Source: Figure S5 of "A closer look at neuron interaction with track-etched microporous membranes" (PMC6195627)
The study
The authors culture human SH-SY5Y neuroblastoma cells, differentiated into neuron-like cells with retinoic acid, on track-etched polycarbonate membranes (20–25 µm thick, coated with poly-D-lysine) with straight pores of 0.8 to 5 µm diameter. They study how pore diameter and seeding density relate to cell migration and neurite growth through the membrane.

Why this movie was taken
It is one of a set of live recordings (Figures S2–S6) that accompany electron microscopy of fixed cells, to follow living cells and their processes on a porous membrane. It is a single greyscale panel that looks like transmitted light, with no fluorescent marker evident. The cells are probably SH-SY5Y, but the caption does not say so. The pore diameter, frame interval and total duration are not given, and no clock is printed. A white scale bar is at lower right; its length is not stated.

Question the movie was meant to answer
How do cells and their processes behave over time on a membrane with pores, including when they are near a pore?

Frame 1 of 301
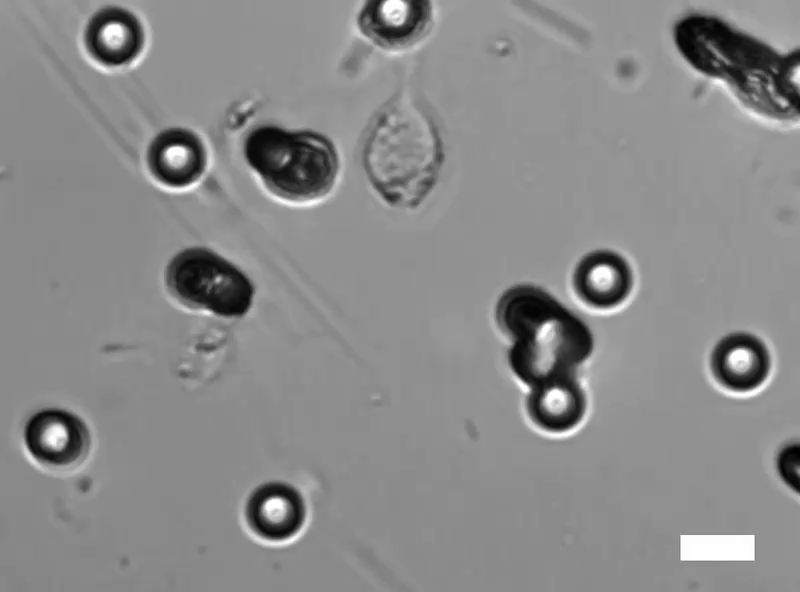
The system is a living cell, probably a retinoic acid-differentiated SH-SY5Y cell, on a polycarbonate membrane pierced by pores. The uniform dark rings with bright centres are best read as single pores refracting transmitted light. The elongated or fused dark shapes are probably tilted tracks or pores that overlap because etching follows randomly placed ion tracks.

In neuron-like cells generally, actin polymerisation pushes out filopodia and lamellipodia, adhesion to the coated surface gives them traction, and microtubules stabilise the extensions that persist. A pore interrupts that adhesive surface but also offers a wall to grip and a route through. The recording can test whether a cell ignores the opening, probes its rim or enters it.

At the start, one cell is clearly recognisable and already polarised: its granular, organelle-filled body narrows into a pale process that reaches toward the pore just above it and seems to meet its rim. The opposite end is blunt, with small dark irregularities that could be membrane ruffles or retraction remnants. The cell is attached but only modestly spread. A smaller granular patch beside a tilted pore could be a thin protrusion, part of another cell or debris. One frame cannot show whether the process is advancing, anchored or retracting.

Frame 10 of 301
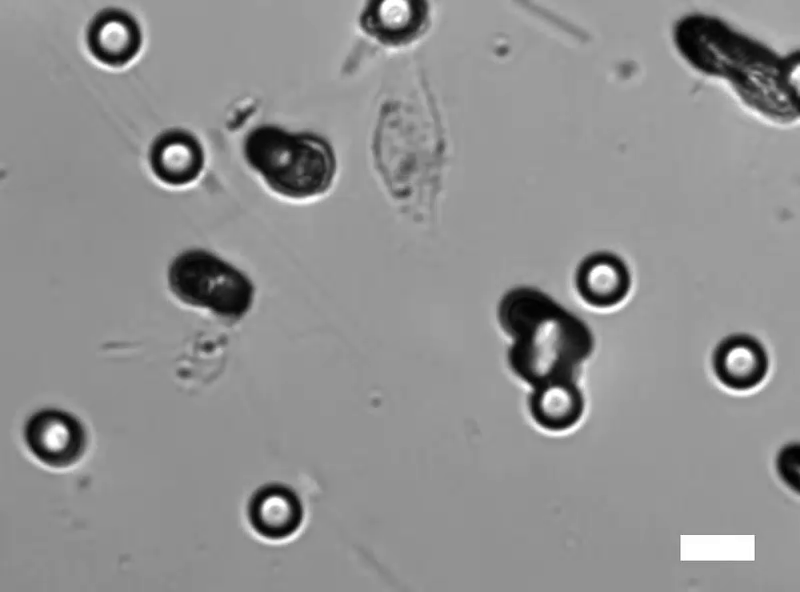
The cell is spreading and stretching along its existing axis instead of pulling its body into the pore. Its narrow neck widens into a pale sheet reaching toward the pore rim, edged on one side by a long, fine border, while the opposite end loses its blunt outline and extends slightly farther away. The folds that cross the body early on smooth out, and the body becomes fainter and narrower. A slight refocus at the start adds to this, but the thinning continues while the pores stay constant.

Probably actin-driven protrusion and new adhesions at both ends are drawing the cell flat, unfolding spare membrane and letting the organelles spread out. Loss of volume into the pore could also thin the cell, but no cytoplasm is seen entering, and the far end is not retracting.

The granular patch by the tilted pore stays in place, so its identity remains open.

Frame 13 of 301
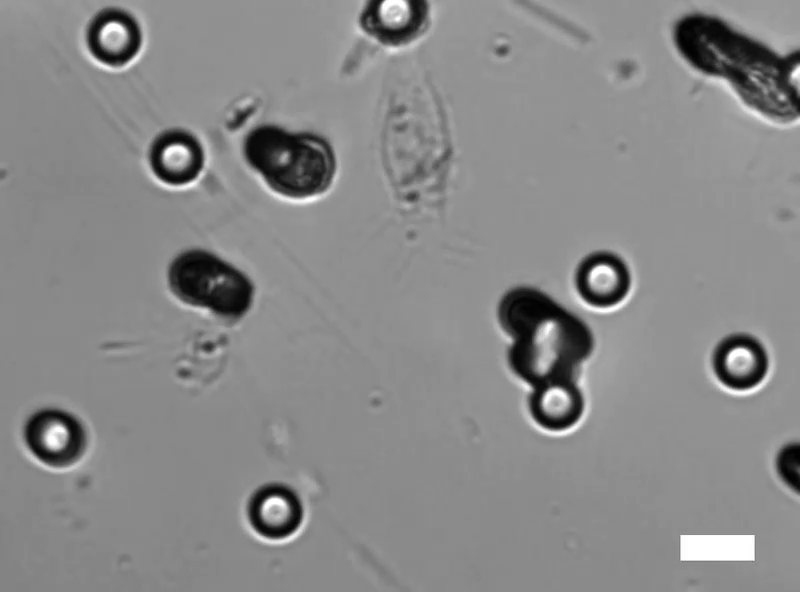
The cell is building a leading edge on the side facing away from the pore. Its far end first pushes out a faint, thin margin, then opens into a fan of fine, straight projections onto bare membrane. These are probably filopodia, bundled actin filaments that test the coated surface, perhaps with a lamella between them too thin to give contrast. A dark granule moves outward into this zone, ahead of the main organelle mass, suggesting that cytoplasm is following the advancing edge. The body itself shifts only slightly.

The pale neck still reaches toward the pore rim, so the cell appears to hold on there while exploring the opposite way. That neck may be a trailing attachment rather than a leading process, but a cell extending from both ends would look similar for now.

A pale clump near a distant pore below is drifting material, not a cell process: one frame earlier a similar clump lay beside the granular patch, too far away for a protrusion to have grown between them.

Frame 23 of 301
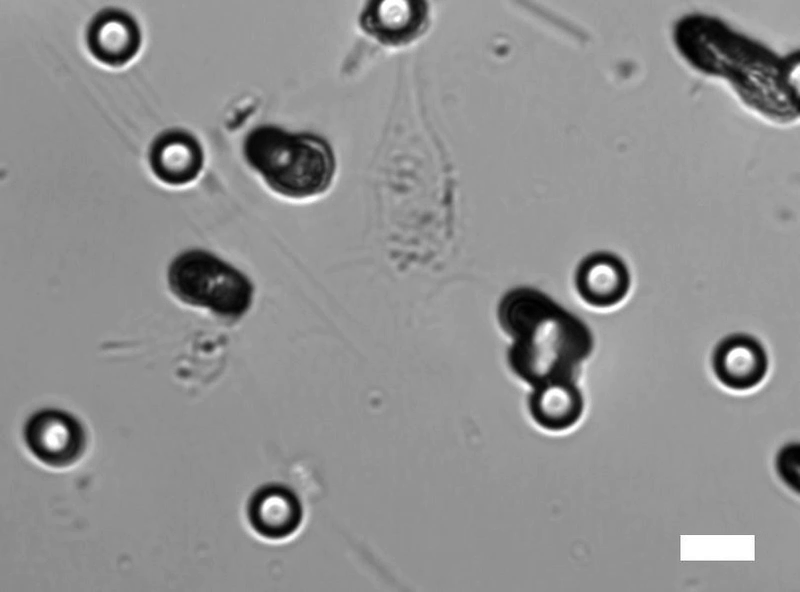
The cell is now migrating away from the pore, and the spread neck described at frame 10 has become its trailing end. Over this interval the organelle-rich body moves steadily forward into the zone the fine projections were exploring. The granules, first led by a short file, fill in to form a broad cluster behind the front. Meanwhile the rear narrows to a long, pale taper that still reaches the pore rim. This makes spreading from both ends less likely.

Probably, actin assembly and new adhesions pull at the front while actomyosin contraction drives the cytoplasm forward. Rear adhesions at or near the rim have not released, so the tail is stretched; its hold could also be inside the pore, which this view cannot show.

The forward-pointing projections give way to thinner ones splayed to both sides. One curves toward the fused pores without clearly touching them, so the cell may simply be sampling its surroundings.

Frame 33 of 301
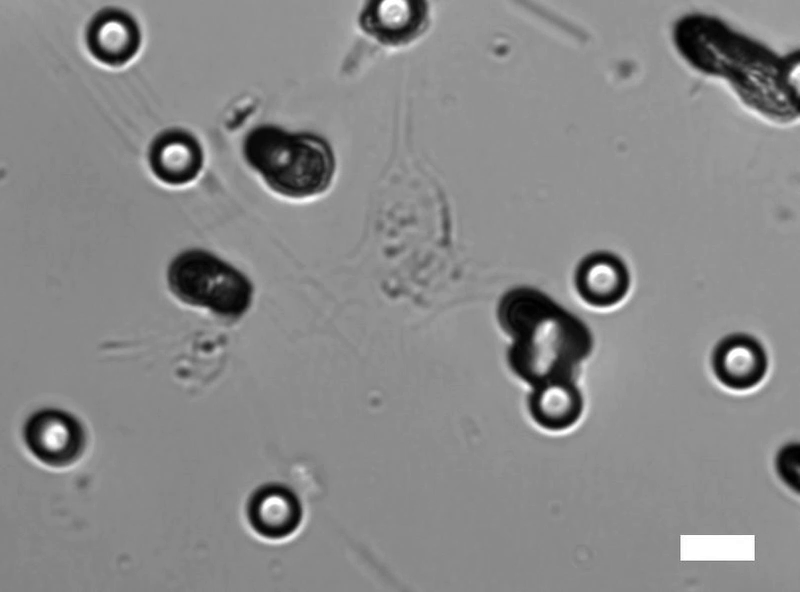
The cell keeps migrating away from the first pore, but its front now divides into two side arms. Its organelles advance a short distance as a group. On one side, the single curved projection becomes a pale band with two fine borders that extends to the fused pores and appears to meet their edge. Contact is now more likely than at frame 23, though the dark rim hides whether the tip grips it, enters or passes beside it. On the opposite side, a broad, thin extension ends in fine branches on open membrane.

Probably the filopodia that found adhesion are being filled in by actin-rich lamella, so two fronts pull against each other. The pore edge may stabilise one arm, but the other grows without a pore, so a pore is not required.

The rear narrows further into a slender, parallel-sided tail with a sharp shoulder at the body, still reaching the original rim. Cytoplasm has probably drained forward while the rear attachment holds; the tail could retract or persist as a neurite-like process.

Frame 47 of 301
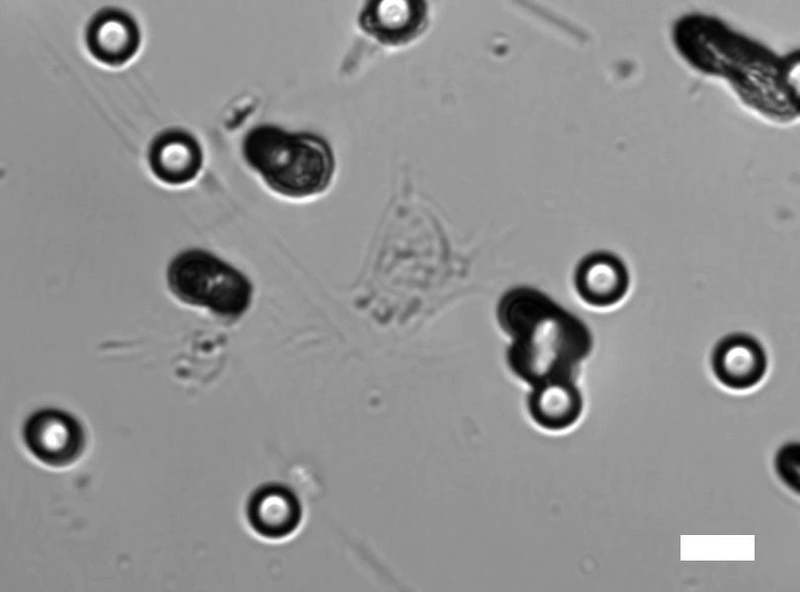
The cell's rear lets go of the first pore and retracts, resolving the question left at frame 33: the slender tail does not persist as a neurite. It stays stretched to the rim until about frame 41 while the body advances little, then shortens from its tip over frames 42–47, by roughly two pore-ring widths, leaving only a short stub. The pore therefore held the cell temporarily. Probably contractile tension overcame the rear adhesions, or these were disassembled; withdrawal spread over several frames fits active contraction as well as elastic recoil. No remnant is visible at the rim, but one inside the pore would be hidden.

As the tail goes, the organelles spread into a broad, triangular front and granules crowd its leading margin, mainly on the side away from the fused pores. Rear membrane and cytoplasm are probably being recycled forward.

The arm to the fused pores persists with no sign of the body entering. Beside it, new fine, straight projections, probably filopodia, extend past the fused pores' near side, and the longest fades or withdraws again, as exploratory sampling would.

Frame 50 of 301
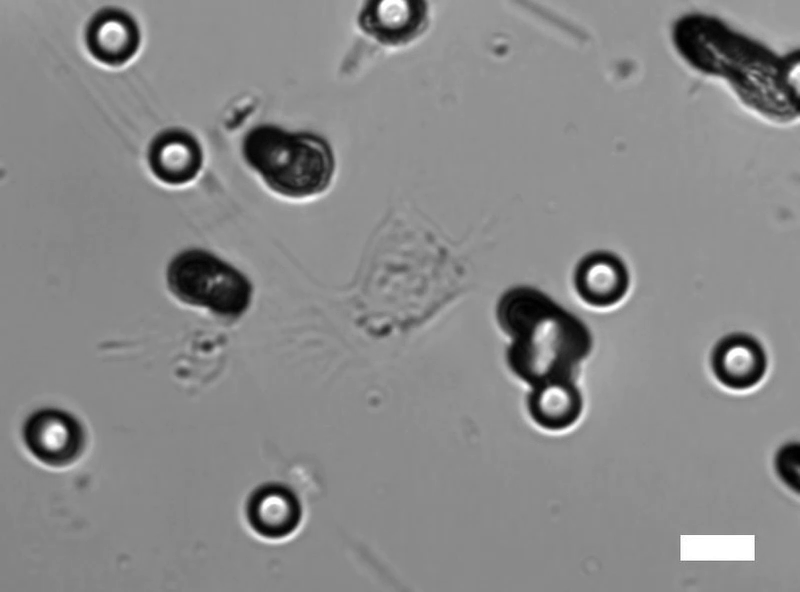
The cell finishes absorbing its released tail and settles into a shorter, broader shape. The remaining stub is drawn into the body by frame 49, leaving a blunt, rounded rear, while the front advances only slightly. The rear is therefore catching up, as expected if stored tension is relaxing and actomyosin is still contracting. The organelles spread more evenly through the widened body, and the separate granule clumps at the front line up into a compact, dark band along the leading margin. That band may be vesicles or folded membrane held behind a thin lamella; without a label they cannot be told apart.

The arm to the fused pores fades and its bordered outline is lost, so this contact, too, may be weakening, although a very thin link could persist. On the opposite side, a fan of fine projections becomes clearer, and the cell's corner draws out until its curved edge meets a long straight line on the membrane. That line has kept its place since the start, so it is probably a scratch and not a cell process. Exploration therefore seems to be shifting toward open membrane, with no sign of pore entry.

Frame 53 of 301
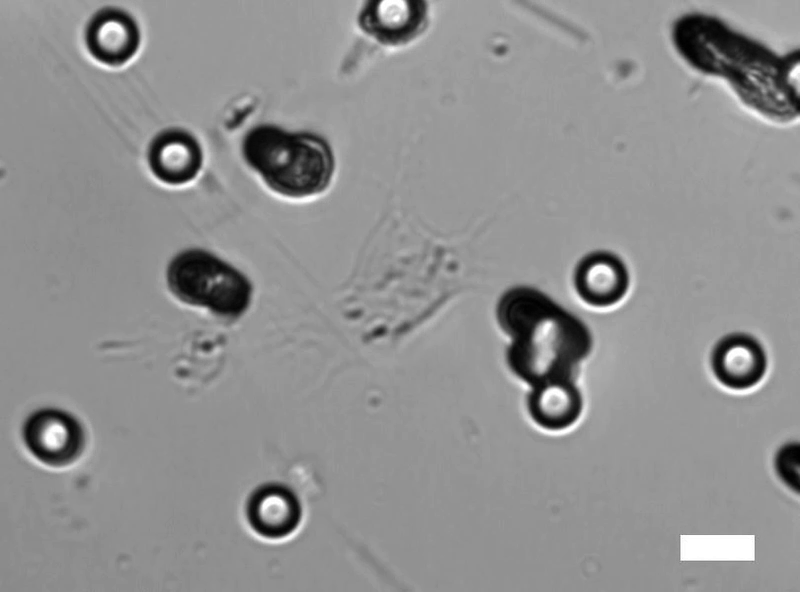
The cell stops shortening and spreads again, changing from a rounded wedge into a flat, many-cornered shape with little forward movement. The body loses contrast, its granules disperse, and its rear corner sharpens into a point with fine strands directed back toward the first pore. The blunt rear of frame 50 was therefore a brief stage. These strands may be new filopodia, or retraction fibres left by the tail and now pulled taut; their rapid appearance fits either.

The corner nearest the long straight line pushes outward, and the cell's concave edge there fills in toward the line. The line itself does not bend or shift, so the cell is advancing onto a fixed mark and is not pulling on a fibre or a neighbouring process. Probably a thin lamella is spreading between this corner and its projections; whether the groove itself offers grip cannot be seen.

At the front, the dark band breaks into separate clumps beside one straight edge, perhaps a contractile actin arc or a fold. Fine projections lengthen at the corner above the fused pores, but no pore is entered.

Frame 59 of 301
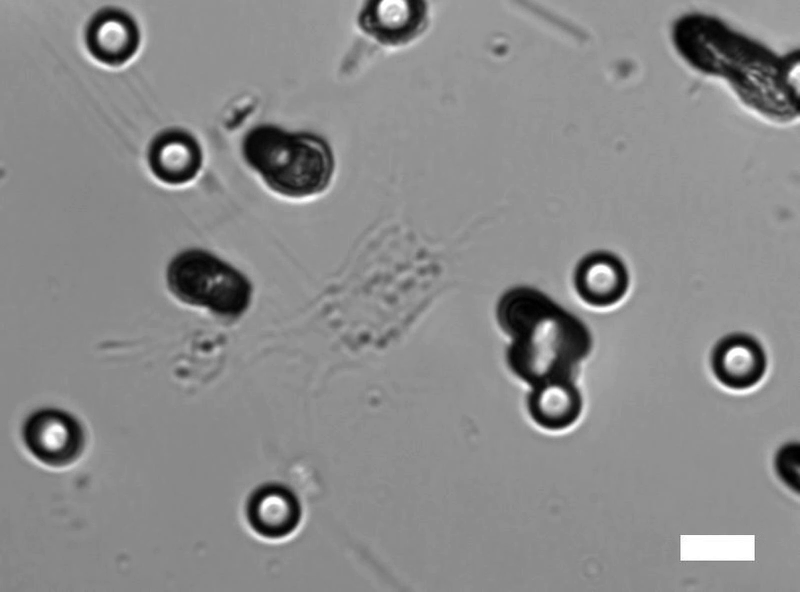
The cell is turning its advance toward the tilted pore with the granular patch, approximately sideways to its earlier path. The corner facing that pore moves outward, with granules following, and the faint strands there become a pale, two-bordered extension joined to the body, clearest from frame 56 onward. Probably the projections that gripped on this side are being filled in by lamella. The extension approaches the granular patch, but no contact or pore entry can be confirmed.

The pointed rear corner rounds off and its strands toward the first pore fade, so they gave the cell no lasting hold there. The body becomes a flat oval with evenly scattered granules. The dark straight edge facing the fused pores thins and breaks up, which favours a membrane fold flattening out over a stable contractile arc, though a dissolving arc remains possible.

The projections above the fused pores persist, and a very faint strand below them still points to the fused pores around frames 54–58, so the cell probably keeps some traction opposite its new front. Its advancing corner now spreads over the end of the fixed straight line.

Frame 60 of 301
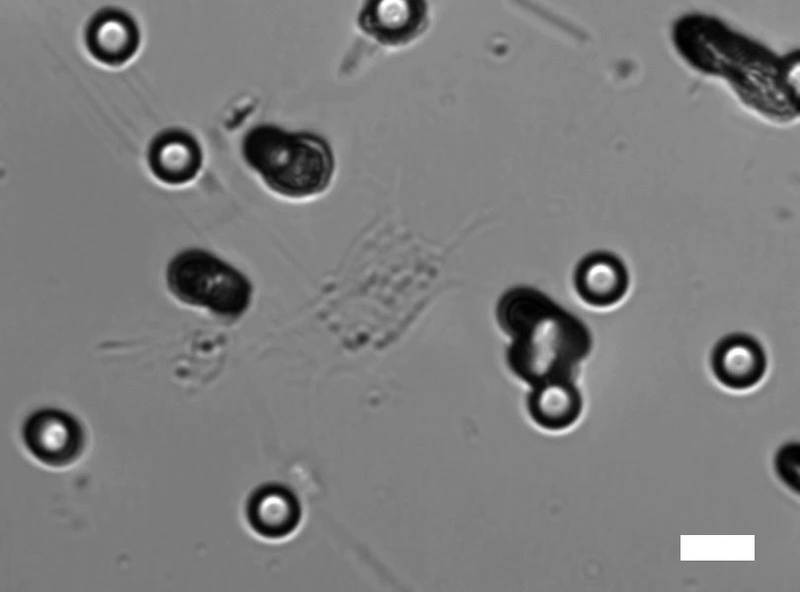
The cell continues its sideways turn with only a small change over this single frame. Its outline stays a flat oval, but the granules on the side facing the tilted pore sit slightly farther out and the body looks fainter. An overall drop in brightness makes it unsafe to read all of that fading as thinning.

The fine projections opposite the new front still leave the same corner, but the longest now seems to end a little closer to the cell. This could be the start of withdrawal, with filopodial actin being disassembled or pulled rearward as that side loses its hold, but one frame cannot separate this from a tip lost to low contrast. The curved strands on the membrane below the cell also become harder to see.

The pale extension still points toward the granular patch without a confirmed contact, and no part of the cell is seen entering a pore.

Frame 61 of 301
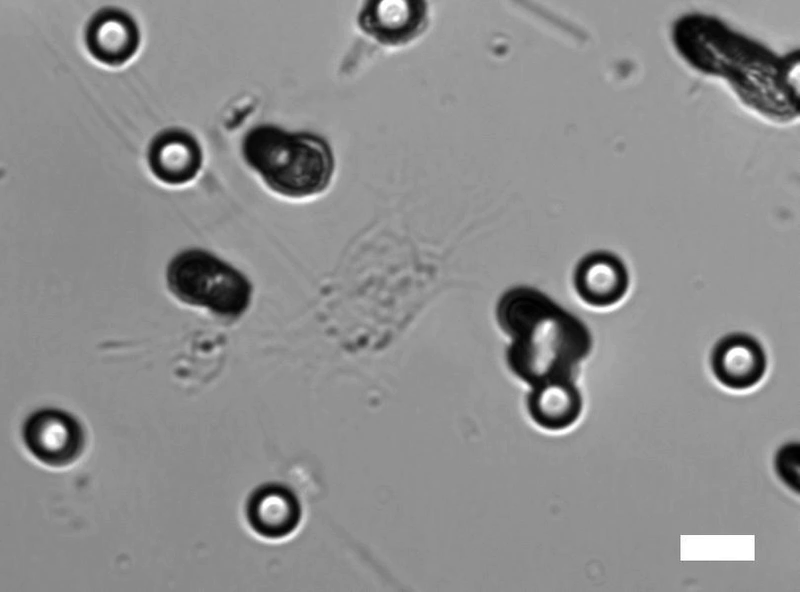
The cell holds nearly the same position and shape over this single frame, still a flat oval with its granules in almost the same arrangement, so neither its body nor its organelles have moved appreciably.

The fine projections opposite the new front are again visible as several long, splayed strands, the longest reaching farther over open membrane than it seemed to at frame 60. The possible withdrawal suggested there was therefore probably a loss of contrast, and these filopodia most likely still extend on that side. Because the whole image brightens and fine detail sharpens at the same time, their apparent lengthening cannot be taken as rapid actin growth. The faint strands toward the first pore and those on the membrane below the cell also reappear, which suggests that thin processes persisted there too.

The pale extension toward the granular patch remains, still with no confirmed contact, and no pore entry is visible.

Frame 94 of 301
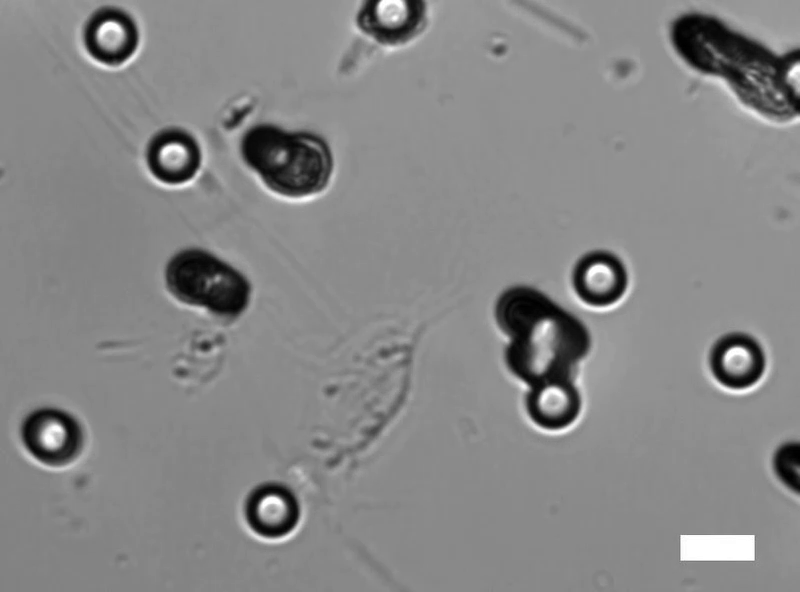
The cell drops its sideways turn toward the tilted pore and migrates steadily toward the single pore with the pale patch below it. Faint strands reach toward that patch first, distinctly by frames 72–77, and the granule-rich body follows, so by now its narrowed front lies close beside the patch. That patch is partly settled debris and does not move. The direction proposed at frame 59 was therefore temporary: the extension toward the granular patch fades. Probably the new protrusions gripped better and contractility pulled the cytoplasm after them.

Opposite the front, the splayed projections thin out. Instead a single strand toward the fused pores strengthens from about frame 62, seems to reach their edge from about frames 68–72 until 88, then swings clear of it at about 89–91 as the cell leaves. The cell therefore renews contact with that rim and loses it again. The strand now behaves more like a trailing retraction fibre than an exploring filopodium.

The side facing the fused pores tightens into a smooth, curved margin between front and trailing corner, lined with dark granules. A contractile actin cable could produce this, though a membrane fold remains possible. No pore entry is visible.

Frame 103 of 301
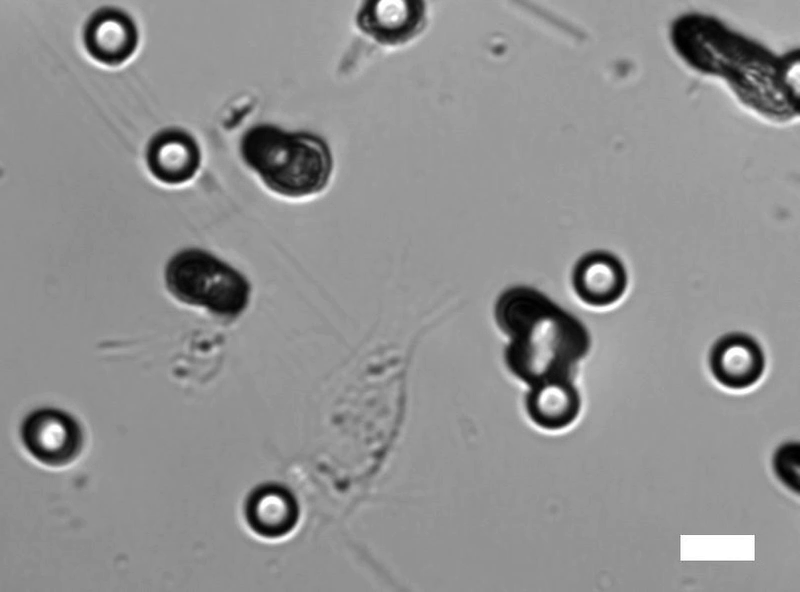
The cell continues advancing toward the single pore, now pushing its front past the pore's side instead of into it. Its granules move forward gradually, and a dark one leads at the tip. By the end, the front tapers into fine borders that point toward the faint band beyond the pore, while short straight strands, probably filopodia, splay onto open membrane. The pale patch by the rim stays put, and no pore entry is visible.

The margin facing the fused pores bows outward. Its dark lining stays largely continuous along the flank, and only its forward end separates into distinct granules from about frame 98. The lining could therefore still be a contractile cable, a fold, or vesicles packed along the edge. A dark bar forms near the trailing corner and begins to split by the end, probably a transient membrane fold.

The trailing strand persists with two fine borders, its tip short of the fused pores' rim, so the rear probably still has some hold on the membrane. The granular patch by the tilted pore and the paired fine strands beside it have not changed shape or place since the focus settled early on, while this cell has crawled away and re-formed repeatedly. They are more likely debris, a cell remnant or a mark in the membrane than an active process.

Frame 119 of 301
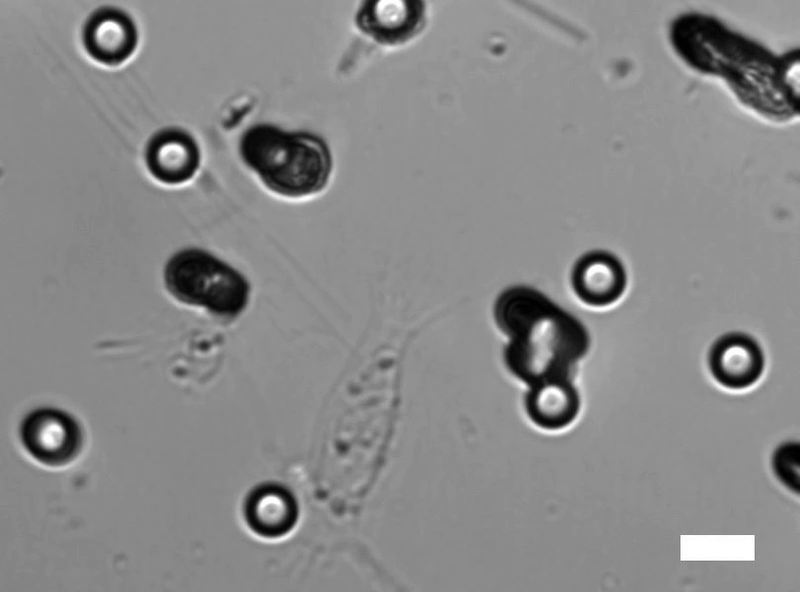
The cell is stretching into a slim spindle as its front keeps advancing past the single pore while its rear stays put. The leading granules move gradually forward and end as a small cluster at the tip, whereas the granules near the trailing corner hardly move and the two-bordered strand there still points toward the fused pores. Probably traction at the front is pulling against rear adhesions that have not yet released, the same kind of tension seen before the first tail retracted at frame 47.

The sides draw in as the cell lengthens. The diffuse lamella facing the tilted pore gives way to a sharper, smoother border, and the opposite margin straightens, with its dark lining thinning into small beads. This fits lateral protrusions being withdrawn under tension.

Fine strands ahead of the tip splay onto membrane beyond the pore, and a thin curved edge now lies across the near end of the faint band. The band is a fixed mark that has kept its place since the start, so the curve is probably the cell's own lamella or strands reaching over it. The cell still bypasses the pore with no visible entry.

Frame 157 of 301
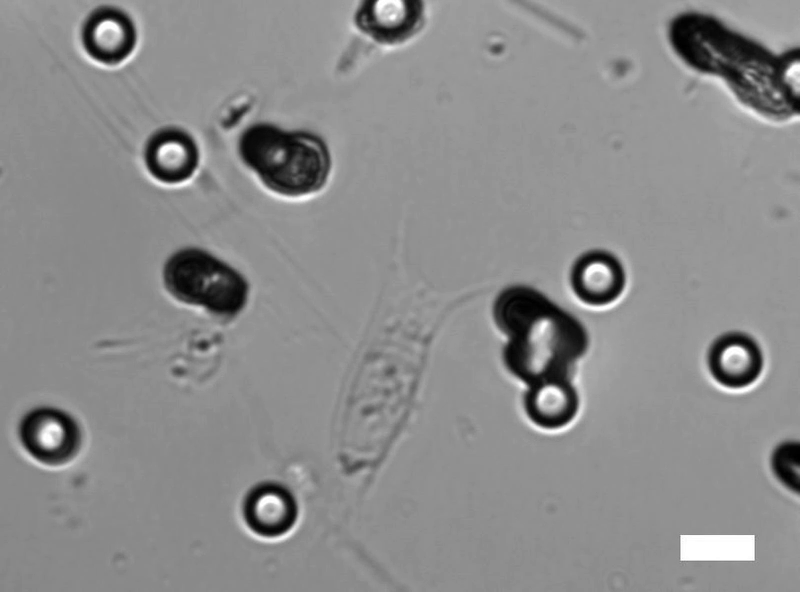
The cell reverses direction: the end that had been passing the single pore becomes the rear, and the former trailing end becomes a two-armed front. The strand toward the fused pores extends first and seems to reach their rim by about frames 125–132, then thickens and stays there to the end. A thin lamella later widens at its base, small granules move into it, and a second fine projection grows onto open membrane. The strand was therefore not just a retraction fibre, as I suggested at frame 94, but a process that could regrow.

The old front holds until about frame 138, then withdraws, fastest around frames 144–151. Its granule cluster gathers into a dark crescent and then an irregular edge, probably membrane and vesicles bunched by actomyosin contraction. Pale strands still trail toward the faint band, so some attachment there probably persists. Loss of grip at the old front or stronger traction at the new one could each tip the balance. No pore entry is visible.

